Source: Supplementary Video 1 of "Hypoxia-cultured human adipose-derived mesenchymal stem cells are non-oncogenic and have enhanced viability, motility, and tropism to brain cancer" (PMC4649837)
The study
The authors isolate mesenchymal stem cells from human abdominal fat removed at surgery, culture them in 21% oxygen (normoxia) or 1.5% oxygen (hypoxia), and compare their growth, survival, differentiation, safety, movement and response to glioblastoma.

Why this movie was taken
It is part of the cell migration tests. Primary (patient-derived) cells were plated on a laminin-coated transparent polymer surface with parallel nano-ridges and grooves (grooves 350 nm wide, 150 nm high), used to align cells. Left panel: normoxia-cultured cells; right panel: hypoxia-cultured cells. The small inset at top right is labelled as the 3D-nanopattern migration assay. The images are greyscale and appear to be phase contrast, with no fluorescent marker visible. Methods state 10-min intervals for 6 h, but the file's frame count does not clearly match this, and no clock or scale bar is printed. The left panel looks the same in the first and last frames, so the panels may not play in step. The printed summary text is not part of the recording.

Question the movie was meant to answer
How do cells from the two oxygen conditions look and move on the grooved surface?

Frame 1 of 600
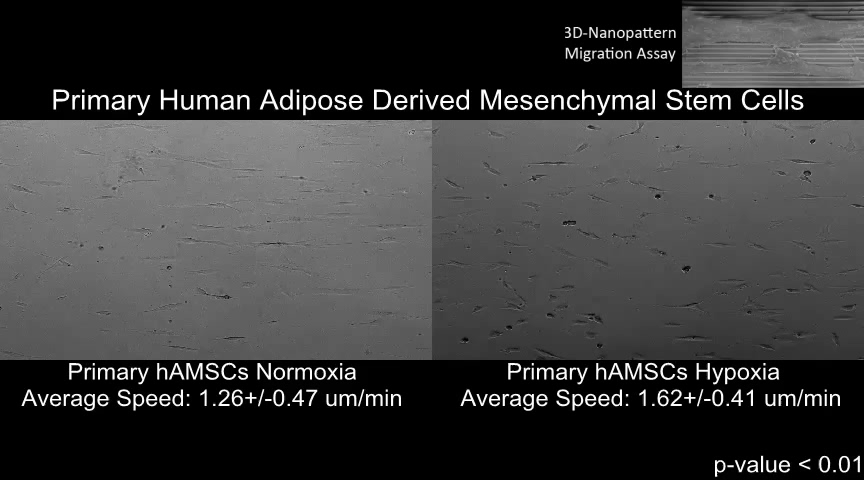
Human adipose-derived mesenchymal stem cells, the fibroblast-like stromal cells of fat, have attached to laminin on a ridged surface and are polarising along it. In such cells generally, integrins bind laminin and build focal adhesions; ridges narrower than a cell confine those adhesions, so actin bundles and protrusions line up with the grooves (contact guidance). The cell then crawls by extending actin at the front, pulling with myosin and releasing its rear. The experiment asks whether culture in 1.5% oxygen changes this machinery; low oxygen is known to stabilise HIF transcription factors, which can alter metabolism, adhesion and motility genes, though nothing here reports HIF.

The normoxia cells are already guided: most are long, thin spindles with drawn-out tails sharing one axis, presumably that of the grooves, which are too fine to see at this scale. The hypoxia cells are also mostly spindles, but many look shorter and more lie obliquely, so their alignment seems looser. That could reflect less spreading, more frequent turning or a different time since plating. Both fields are sparse, leaving most cells room to move without crowding. Scattered compact, dark bodies, more conspicuous under hypoxia, may be rounded, poorly attached or dying cells, or debris. One frame cannot show speed or direction.

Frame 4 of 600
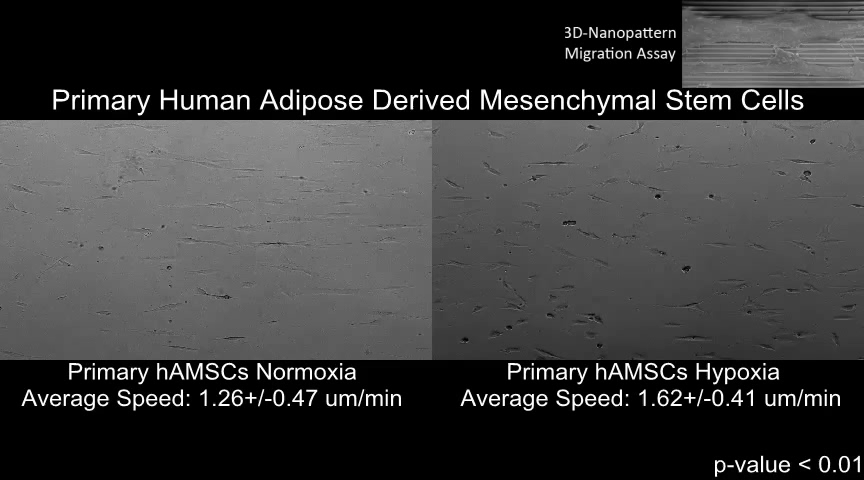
Neither population visibly moved or changed shape over this interval. The normoxia spindles keep their shared axis and long tails. Under hypoxia, the obliquely lying cells, the branched cells and the compact dark bodies all hold the same positions and outlines, with no protrusion advancing and no rear retracting.

This does not show that the cells are stationary or that their adhesions are locked. Six hours sampled every 10 minutes would give only about 37 images, far fewer than the file's 600 frames, so these frames probably repeat one recorded image or span very little real time. Mesenchymal cells crawl slowly, because each step requires building new integrin adhesions, contracting and releasing old ones, so a real step needs a longer interval to show. The looser alignment under hypoxia therefore remains a difference in posture, not yet in movement, and the dark bodies cannot yet be sorted into living cells, dying cells or debris.

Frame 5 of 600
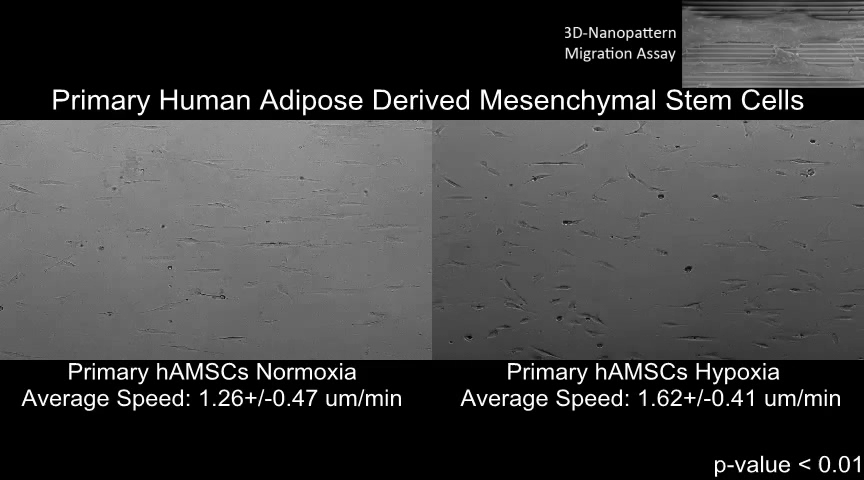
The cells have now visibly remodelled and crawled a little, which supports the earlier suspicion that the file holds each recorded image for several frames. Under hypoxia, many cells shifted by only a fraction of their length and in differing directions, while small specks stayed put, so the movement belongs to the cells. One cell thinned into a tapered spindle. Another drew into a compact, oblique form, so adhesions and protrusions are not strictly confined to the groove axis.

Some dark bodies now look like living cells. A compact double body has lost one half and has a tapered process in its place, and a round body near the lower edge appears replaced by a flatter spindle. Both fit re-spreading on laminin, the first perhaps after division, though no division was seen. Two other round bodies barely moved.

The normoxia spindles mostly kept their places and alignment, though some round bodies disappeared or shifted. One step cannot rank the speeds.

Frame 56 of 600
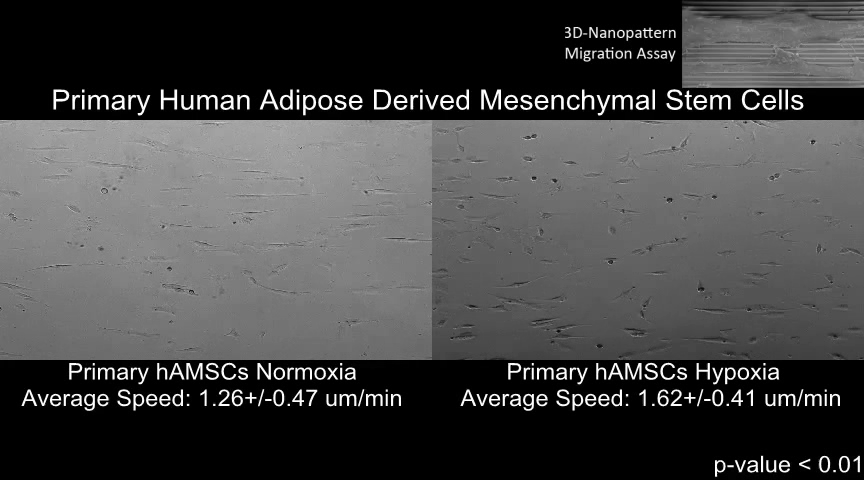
Both populations are now crawling and repeatedly rebuilding their shape, so their adhesions are turning over rather than locking the cells in place. A crossed, oblique pair of normoxia cells comes apart: one slides away along the shared axis while the other swings and stretches into a long spindle close to it. This fits off-axis adhesions being lost and those along the ridges strengthening.

Another normoxia spindle, in the lower half, shortens, arches and becomes a large, bright-rimmed sphere. It briefly shows a cleft, closes again, then flattens on the same spot. Mitosis could explain this, but no two daughters part, so rounding without completed division is possible. Near the upper left debris, a tapered cell has also drawn in and rounded. Several small dark specks never moved and are probably debris or surface marks.

Under hypoxia, division is plain. A branched cell toward the upper right rounds into one sphere, then splits into two equal round daughters lying oblique to the grooves. A spindle near the upper left rounds in place and has just become a pair lying nearly along the axis. The crowded lower cells have spread out and more now lie along the axis, while other cells remain upright.

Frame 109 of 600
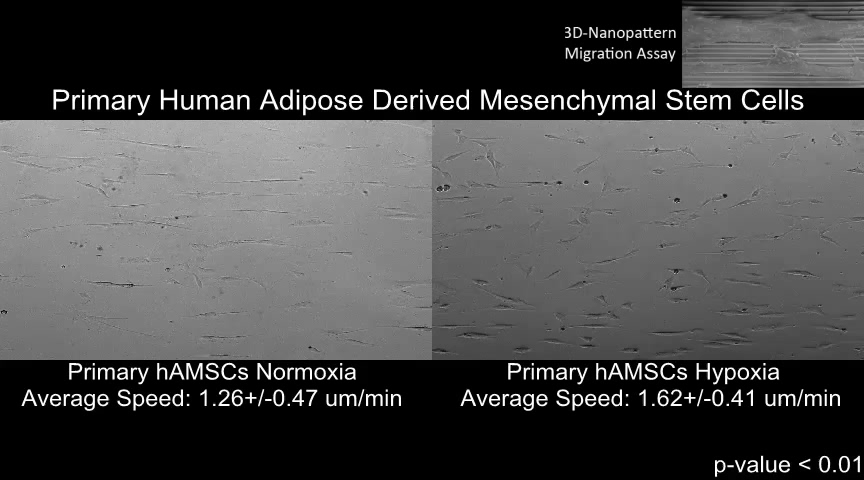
Contact guidance is now producing net travel: normoxia cells keep moving while they reorganise along the shared axis. The granular cell in the lower middle crawled leftward along that axis, with a dark round body riding on its rear part, and finished as a thin, straight, high-contrast spindle that still bears the body. This fits adhesions and actin bundles consolidating along the ridges. A cell above it, compacted behind a dark body, moved the same way fairly evenly over about a dozen images, then slowed and thinned. Mesenchymal crawling is probably alternating contraction with re-extension here, though the dark bodies could be carried debris.

The round normoxia cell near the upper debris shrank and was replaced on the same spot by a small, flat, tapered cell, which favours re-spreading. Only one cell is seen, so no division is shown.

Under hypoxia, the two daughter pairs re-spread. The upper-left pair flattens into two spindles in line along the grooves, which then move apart. The upper-right pair spreads along an oblique line and separates. At the left edge, a flat cell rounds up and ends as two round bodies, a third division. The lower cells remain mostly aligned, while branched and upright cells persist above. Other round bodies stay round throughout, too long for mitosis, so these are probably dying or weakly attached cells, or debris. Neither condition looks clearly faster by eye.

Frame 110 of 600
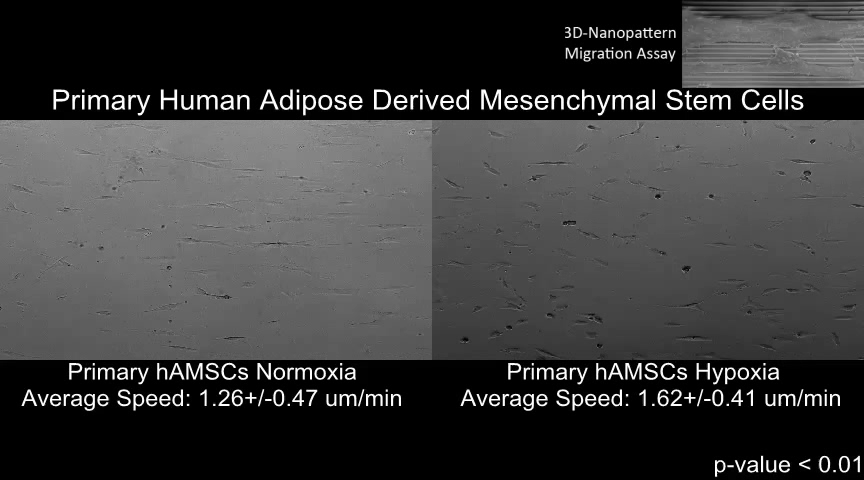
No cell could make this change in one step. Nearly every cell in both panels changes place and shape at once, so the recording has almost certainly jumped back to its start. The compact double body and short, oblique spindles are back under hypoxia, and the granular normoxia cell is again short and bent, with its dark round body. The jump is therefore not a mass detachment or reversal. A pass of about 109 frames, with each image held for about three, would fit the stated 6 h at 10-min intervals.

The jump also sets the beginning beside the end. The granular cell finished two to three body lengths along the ridges, longer and straighter. Under hypoxia, many lower cells ended longer and better aligned, while branched and upright cells persisted above. The looser hypoxic alignment was thus partly an early state, probably before adhesions and actin had fully organised along the grooves. Later frames may only repeat these same cells.

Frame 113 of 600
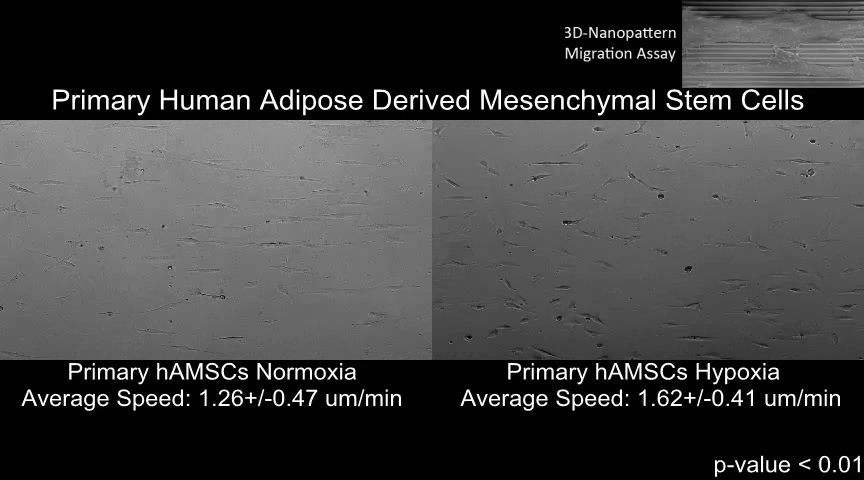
The cells are taking the same first crawling step again, so this interval confirms the replay and adds no independent cells or divisions. Both populations hold still, then change together in one step. Under hypoxia, the compact double body again keeps one dark half while the other gives way to a tapered process lying roughly along the groove axis. The short cell beside a dark round body again appears as a long, oblique spindle reaching toward it.

If images are 10 minutes apart, that process formed within one interval. In other cultured cells, dividing cells stay tethered by retraction fibres and surviving adhesions, which let daughters re-spread quickly along their old footprint. That could apply here, but a rounded cell simply re-attaching fits too.

The normoxia spindles barely shift, while the round body on the granular cell changes outline more than place. One repeated step still cannot rank the two conditions' speeds.

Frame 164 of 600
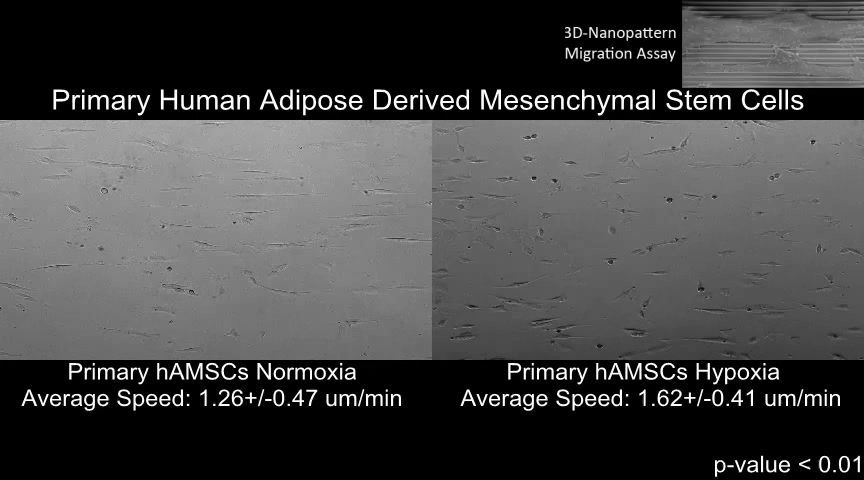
The replay confirms that some rounding events are cell divisions, most clearly under hypoxia. There, a branched cell toward the upper right pulls in its arms, becomes a single sphere, and splits into two equal round daughters. A spindle near the upper left rounds without leaving its place and becomes a pair in line with the grooves. This is mitosis: in cultured cells generally, adhesions loosen and cortical actomyosin tension rounds the cell, then a cleavage furrow separates the daughters.

The normoxia event is less complete. Below the granular cell, an adherent spindle shortens into an arched form, then becomes a large, bright-rimmed sphere. A cleft appears for about one image and is lost, after which irregular, spread material and then one flatter, elongated cell occupy the site. Mitosis is likely, but two daughters never separate; they may overlap, or the furrow may have failed, or the cell may only have rounded and re-spread.

Near the upper debris, a tapered cell draws in and rounds on the spot. Meanwhile the granular cell bunches near its dark body, then moves leftward and re-extends, consistent with contraction alternating with protrusion. The lower hypoxia cells again become longer and better aligned. These are the same cells, not new replicates.

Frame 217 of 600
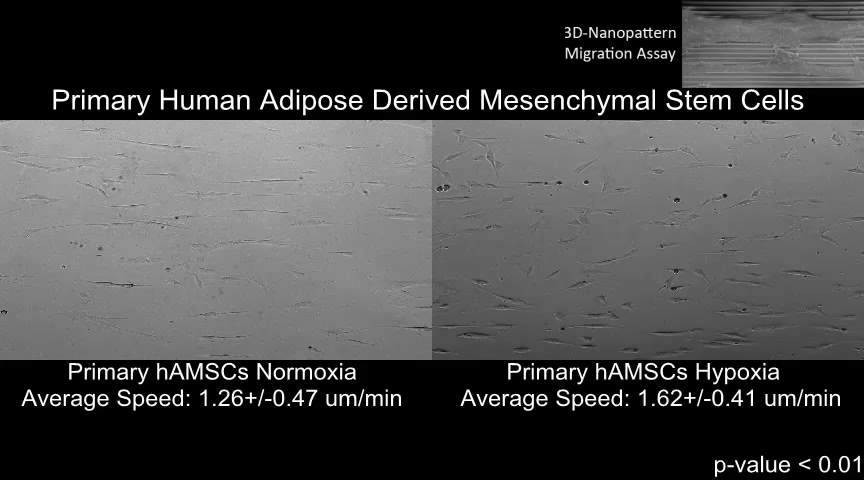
The granular normoxia cell again completes its run along the ridges, and its sequence fits contraction followed by elongation. It gathers around its dark round body, then extends leftward and thins into a straight spindle. The dark body goes with it all the way: it pauses for a few images while the front advances, then catches up and ends on the final spindle. A second dark body close above the path never moves and is easily mistaken for one left behind. The carried body is therefore firmly attached to the cell or part of it. The cell above compacts behind its own dark body and both move left at a fairly even pace, then the body nearly stops while the cell stretches thin, perhaps as new adhesions settle along the ridges.

Near the upper debris, the sphere is replaced early by a flat, oblique cell that then persists, favouring re-spreading over detachment.

Under hypoxia, the upper-left daughters flatten end to end along the grooves and then part, while the upper-right daughters spread obliquely and separate. A cell at the left edge rounds and finishes as two. The lower cells again end elongated while branched cells persist above. The endpoint matches the first pass, so this adds detail but no new replicates.

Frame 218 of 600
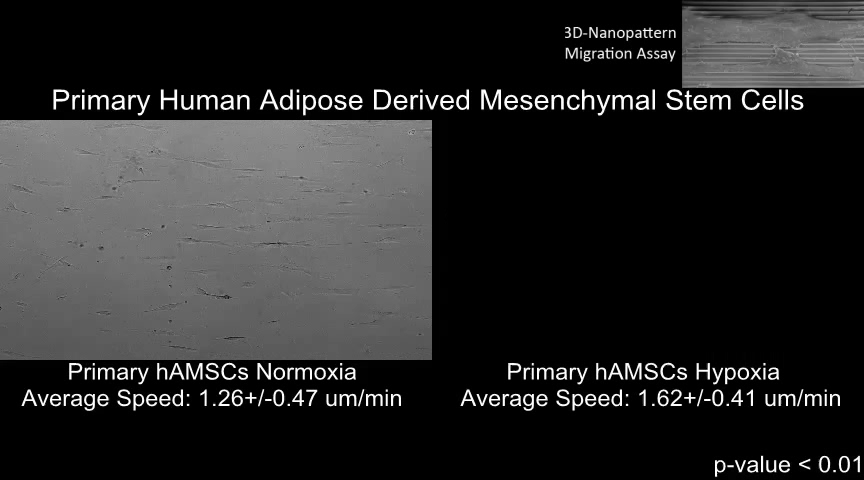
The normoxia cells have not reversed their migration; their recording has restarted a second time. The granular cell goes from a thin, straight spindle back to its short, bent form several body lengths away, while neighbours across the field change place and shape in the same step, which no crawling cell could do.

The hypoxia cells vanish together because their panel goes blank, probably as that clip ends. Synchronous death or detachment would leave rounded bodies, remnants and the surface itself in view. Their last visible state is therefore mixed: elongated, mostly aligned lower cells, with branched and round cells persisting above.

Setting the normoxia end beside its start again separates travelling cells from passive objects. The granular cell has relocated and straightened, whereas a pair of small dark bodies to its upper left occupies nearly the same place at both times, favouring debris or non-migrating cells. While the hypoxia panel stays blank, the two conditions cannot be compared.

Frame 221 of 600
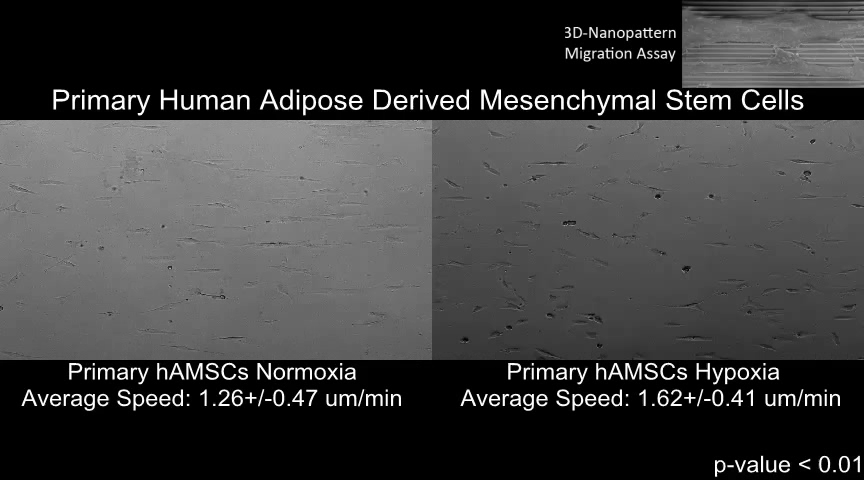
The hypoxia cells did not recover from any loss: their recording has restarted, with the surface fully populated by already polarised, adherent cells. No population could re-attach and spread across a whole field in one step. The compact double body is back beside oblique, upright and branched cells, and the crowded lower cells are again short and loosely aligned. This supports the blank panel having been a gap between clips.

The normoxia cells meanwhile changed only modestly. The granular cell stays near the same place while the dark round body at its end becomes more distinct, and most long spindles keep the shared axis, presumably because their ridge-guided adhesions persist. Some round bodies shift or change outline, including near the upper debris.

The normoxia clip reappeared first, so the panels may be slightly out of step. Shapes at the same moment may therefore not match equal times, and the replay adds no new cells.

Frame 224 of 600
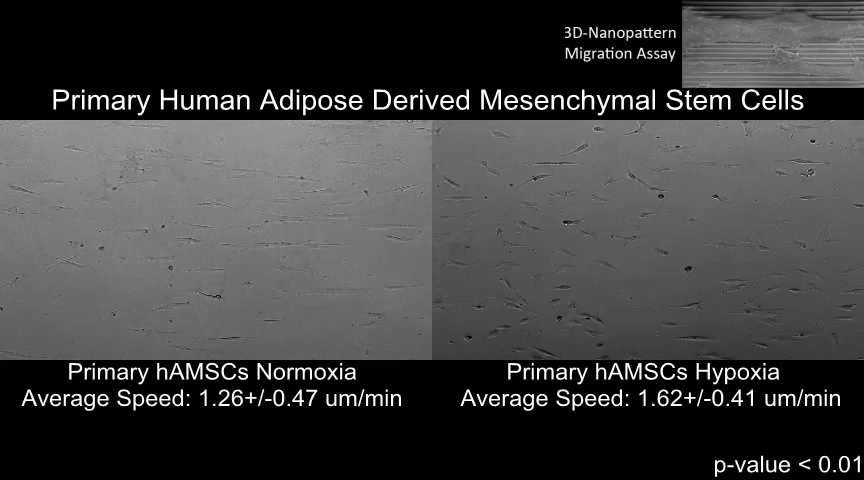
The hypoxia cells take their first recorded crawling step for a third time, holding still and then changing together, so this is the same behaviour seen again, not new events. The double body again keeps one dark half beside a tapered process, and the cell near the dark round body again becomes a long, oblique spindle.

The same step shows adhesion being lost as well as gained. A branched cell near the top edge has shortened its long, thin tail, probably as rear adhesions release and myosin pulls the tail in. In the crowded lower group, a few compact dark bodies are replaced by flatter, tapered cells, which fits living cells re-spreading on laminin. The field brightens slightly, so the changed outlines are better evidence than the paler tone. The larger dark body in mid-field barely moves.

The normoxia spindles keep their shared axis, and only a few round bodies and the granular cell's end change outline.

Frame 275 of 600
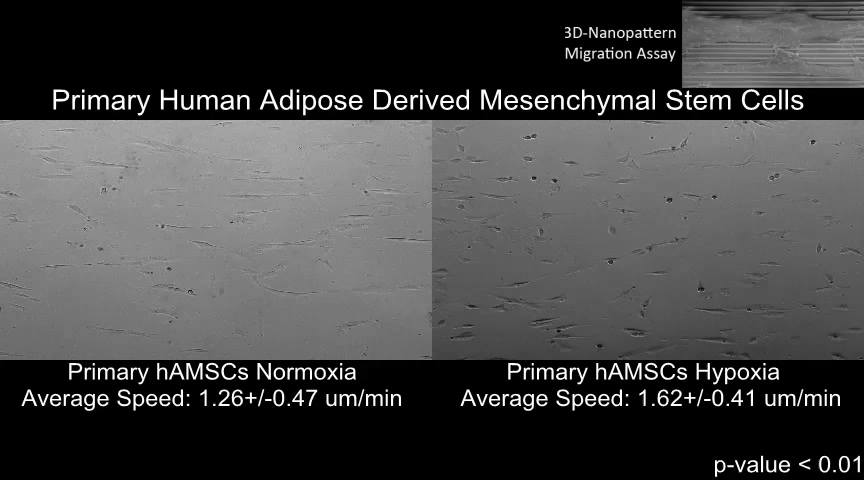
Rounding and division can now be given rough durations. Under hypoxia, the branched upper-right cell is a single sphere for two images and a compact daughter pair next; the upper-left spindle is likewise round for two images before it becomes a pair. If each image is held for about three frames and taken every 10 minutes, both went from sphere to two daughters in roughly 20 to 30 minutes.

The normoxia spindle below the granular cell stays round for six or seven images, about an hour, shows a cleft only briefly, and gives way to spread material and one flatter cell. That is within a plausible range for mitosis, but it is slower than the hypoxic divisions and no daughters separate, so delayed or failed division is also possible. With one event on this side, it says nothing about the two conditions.

The granular cell's dark round body moves left with it, while another dark body nearby barely moves. Elsewhere, an oblique normoxia cell elongates, then shortens into a compact oval, so cells also contract off-axis. Near the upper debris, the tapered cell stays in place, draws in and rounds, then begins to shrink as it re-spreads. The lower hypoxia cells again lengthen and align, adding no new replicates.

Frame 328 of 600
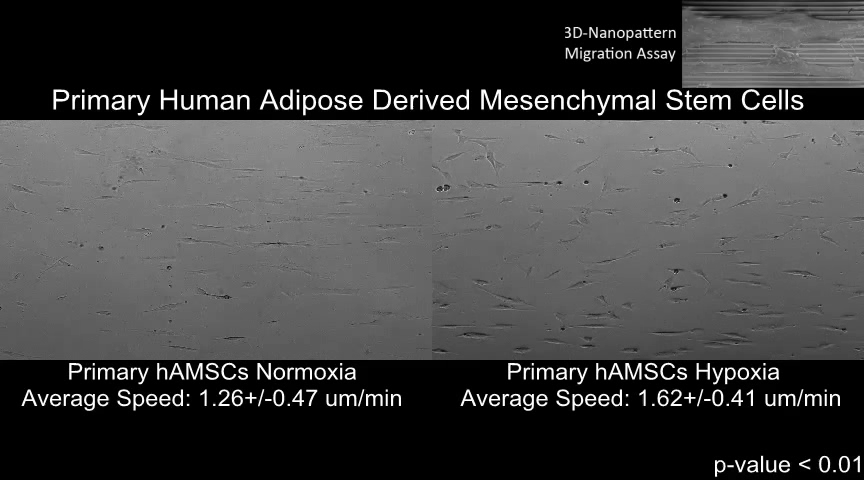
The normoxia cells have not undone their migration: after nearing the end of their recorded run, their clip restarted, and the granular cell returns to its short, bent form too abruptly for crawling. The hypoxia cells are still in their late state, with long, aligned lower cells, so this moment does not compare equal times.

Before the restart, the replay clarifies how the granular cell handles its dark round body. Both first move left, the cell bunching around the body. The body then pauses for a few images while the front extends and thins ahead of it, and finally moves on to end upon the straight spindle. That is how a crawling cell's rear behaves, holding until its adhesions release and then being pulled up, so the body is probably attached at the trailing part or belongs to it.

The cell above travels left over several images, fairly evenly, and stalls only late as it stretches along the ridges. Its front probably keeps building adhesions while myosin pulls the rear along.

Under hypoxia, daughters of the two divisions re-spread and part, the upper-left pair along the grooves and the upper-right pair obliquely, and the left-edge cell again ends as two round bodies. None of this adds new replicates.

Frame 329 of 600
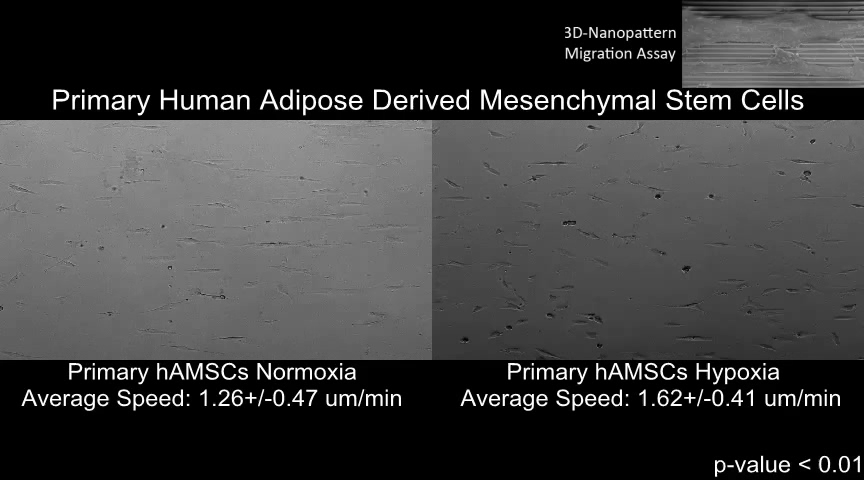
The hypoxia cells restart only now, one image after the normoxia clip returned to its beginning. The compact double body and shorter, oblique spindles return here across the whole field at once, far too abruptly for crawling.

This puts the hypoxia end directly beside its start. The lower cells finish as longer, tapered spindles along the groove axis, consistent with actin and adhesions strengthening along the ridges. Yet broad, branched cells are prominent near the upper left at the end, so ridge guidance has not captured every cell. Most dark bodies do not occupy matching places at the two times, which argues against all of them being fixed debris. The pair of round bodies at the left edge belongs to a cell that has just divided.

The normoxia cells change only modestly: the granular cell's dark round body shifts slightly left, while neighbouring spindles keep their axis. The replay adds no new cells.

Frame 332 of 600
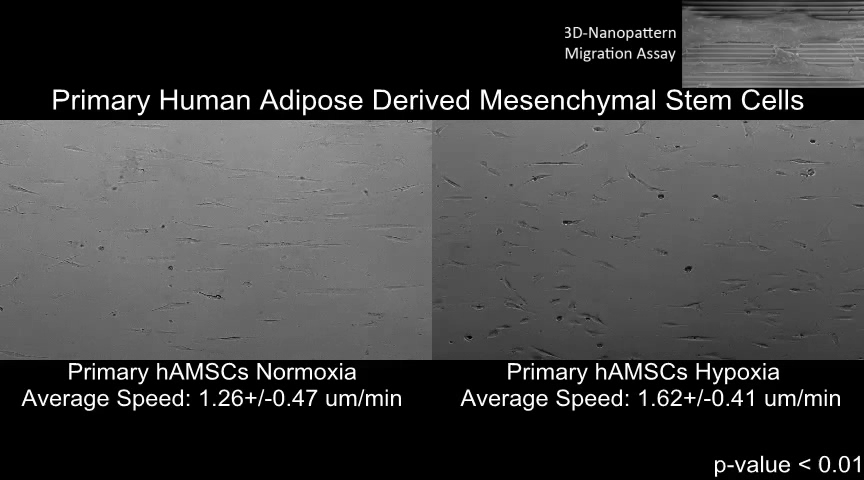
The hypoxia cells again take their first recorded crawling step, holding still and then changing together, so this is the fourth view of the same behaviour, not new evidence. The double body again keeps one dark half beside a tapered process, the cell above it forms a long, oblique spindle reaching a round body, and a round body in the lower group gives way to a flatter cell.

The added detail is a difference in adhesion. Several compact bodies shift slightly the same way along the groove axis, while the long spindle above them and some specks stay nearly fixed. Crawling cells should go in differing directions, so this may be passive drift of weakly attached cells in the medium, whereas broad integrin contacts hold the spindles. One small step cannot prove that, but such displacement should not be read as migration.

Among the normoxia cells, the spindles hold their axis. A mid-field dark body looks rounder, and the granular cell's body shifts slightly left.

